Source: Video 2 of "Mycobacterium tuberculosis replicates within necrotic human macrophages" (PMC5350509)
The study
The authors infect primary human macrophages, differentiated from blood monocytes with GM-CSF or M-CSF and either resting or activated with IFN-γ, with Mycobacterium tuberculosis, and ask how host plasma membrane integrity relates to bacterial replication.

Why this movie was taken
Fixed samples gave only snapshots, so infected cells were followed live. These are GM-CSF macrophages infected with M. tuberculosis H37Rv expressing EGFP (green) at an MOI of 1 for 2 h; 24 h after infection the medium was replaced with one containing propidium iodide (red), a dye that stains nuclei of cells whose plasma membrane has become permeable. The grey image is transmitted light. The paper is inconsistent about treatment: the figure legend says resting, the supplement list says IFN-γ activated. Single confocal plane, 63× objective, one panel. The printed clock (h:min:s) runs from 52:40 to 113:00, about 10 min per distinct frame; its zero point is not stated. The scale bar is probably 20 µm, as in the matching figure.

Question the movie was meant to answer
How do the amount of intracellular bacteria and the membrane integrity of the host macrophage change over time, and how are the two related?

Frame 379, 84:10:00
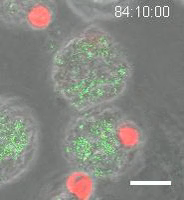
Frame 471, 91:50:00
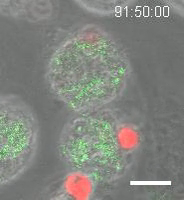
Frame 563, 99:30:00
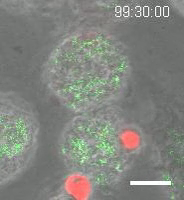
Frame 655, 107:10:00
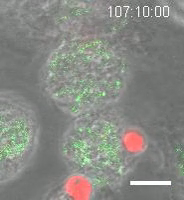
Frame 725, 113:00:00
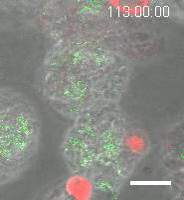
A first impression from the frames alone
A small satellite bacterial clump appears in the corpse and persists while the main masses fluctuate. Seen: at the lower edge, away from the main EGFP masses, there is only faint speckle around 77:00. A small dot is visible from about 78:30-82:00, a bright, irregular clump by 88:50-91:50, and it remains at 99:10, 109:30 and 113:00, when in-plane EGFP or the nuclear profile is reduced. It also looks bright in transmitted light. Inference: because it does not rise and fall with the corpse-wide focus changes, this may be local replication after host rupture, which the summed EGFP area would hide. A clump settling into the plane is the main alternative.

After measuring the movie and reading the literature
Bright speck in dead macrophage: mostly not fluorescence
In one dead macrophage, a speck that looks like a new bacterial clump is mainly a bright grain in the transmitted-light image over a faint green strand that was already there; the green rises about 1.5-fold, but one focal plane cannot show whether that is growth or movement.

The decisive test, whether this spot grew or moved into the plane, cannot be run: the movie is one focal plane, with no z-stack or replication reporter. Everything below concerns one spot in one corpse.

A dead macrophage full of M. tuberculosis was said to acquire a small bacterial clump after about 78 h, independent of focus and perhaps replicating. A spot is there from about frame 311 to the end, drifting with the corpse. But most of it is not fluorescence. Contrast is 31/42/33 in red/green/blue at frames 440-475 and 38/44/38 at the end: a bright transmitted-light grain with a smaller green part. The grain emerges gradually from about frame 220, and green was already present at that place at frames 150-170, at the end of a strand from the right-hand mass. Twelve of 19 other grey grains in the same corpse also brightened.

The claim of focus independence fails for the green part. It co-varies significantly with 3 of 5 focus proxies (nuclear area 0.62, nuclear red 0.40, the neighbouring upper cell 0.46); for the left cell and the rest of the corpse the agreement is positive but not significant. The grey part does not follow nuclear area (-0.07). In the last frames the nucleus shrinks and green falls from 14.7 to 6.2, while the grain is at its brightest: what persists is the grain. At 109:30, cited as a moment of reduced nucleus, the nucleus is near its largest.

Several results go against a purely optical reading. At matched nuclear area the spot's EGFP rises 1.50-fold, the reference spot 1.12-fold. A simulated constant spot never reached the observed slope in 400 runs, while doubling times of 36-60 h did so ordinarily; a 24.7 h doubling always overshot. Only 3 of 6 regions follow nuclear area, so the proxy is imperfect, and most brightening grains carry some green. Conversely, the slope from frame 373 includes zero and the adjacent strand does not grow. Slow growth and a tilting or settling bundle therefore remain open.

The paper images one plane and sums GFP per cell, reporting growth after membrane rupture (Figs 2, 4); I found nothing on single clumps. PMC5319838 had already shown growth in 90 of 92 dead human macrophages, so replication here would be a known kind of event. Video 1 cannot test it.

Conclusion: a grain over a pre-existing, focus-sensitive bacterial strand is most likely (about 60%); local replication is possible (about 25%). Seen: channel make-up, timing, co-variation and the 1.5-fold rise. Untested: the grain's identity and the cause of the rise.

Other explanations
1) Local replication of bacteria at the strand end. For: focus-adjusted slope 0.195/h [0.03, 0.41] from frame 293; by simulation the observed slope is ordinary for doubling times of 36-60 h. Against: the slope from frame 373 includes zero [-0.07, 0.46]; little rise after about frame 550 (13.0 to 13.9); the adjacent strand does not grow; a 24.7 h doubling gave a larger slope in 400 of 400 runs. The nuclear proxy is imperfect. About 25%.
2) A bacterial bundle, itself bright in transmitted light, entering the plane, with no separate grain. For: green follows focus and most brightening grains carry green. Against: grey and green vary independently. About 14%.
3) Compression or display artefact alone. Against: lasts over 400 frames, moves smoothly. About 1%.
Tests needed to decide: z-stacks and a replication reporter. Neither exists for this movie.

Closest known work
PMC5319838 (opened, passages): in human macrophages, 90 of 92 dead infected cells showed positive Mtb growth, median doubling 24.7 h (interquartile 19-34 h), bacteria staying with the corpse as a growing clump. Same: growth in dead macrophages. Differs: per cell, no secondary clump in the passages read. PMC5350509 (source, opened): same claim per cell. PMC8674758, PMC8566596, PMC13522540: search abstracts only. What is left as new: at most, unequal in-plane change of one strand end in one corpse, unproven.

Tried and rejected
My first version said growth was not supported and that growth at the published rate would have been seen. That leaned on injecting growth into a different, brighter spot. Simulating at this spot's own brightness and noise shows a constant spot fits badly and 36-60 h doubling fits, so the verdict is now 'cannot tell'. Whole-corpse EGFP as a focus proxy gave weak, non-significant agreement and is reported, not dropped. The spot tracker jumps to x=112 before about frame 240, so a fixed box was used there. The grain census depends on peak thresholds and has no drift-corrected tracking. Video 1 failed on resolution.

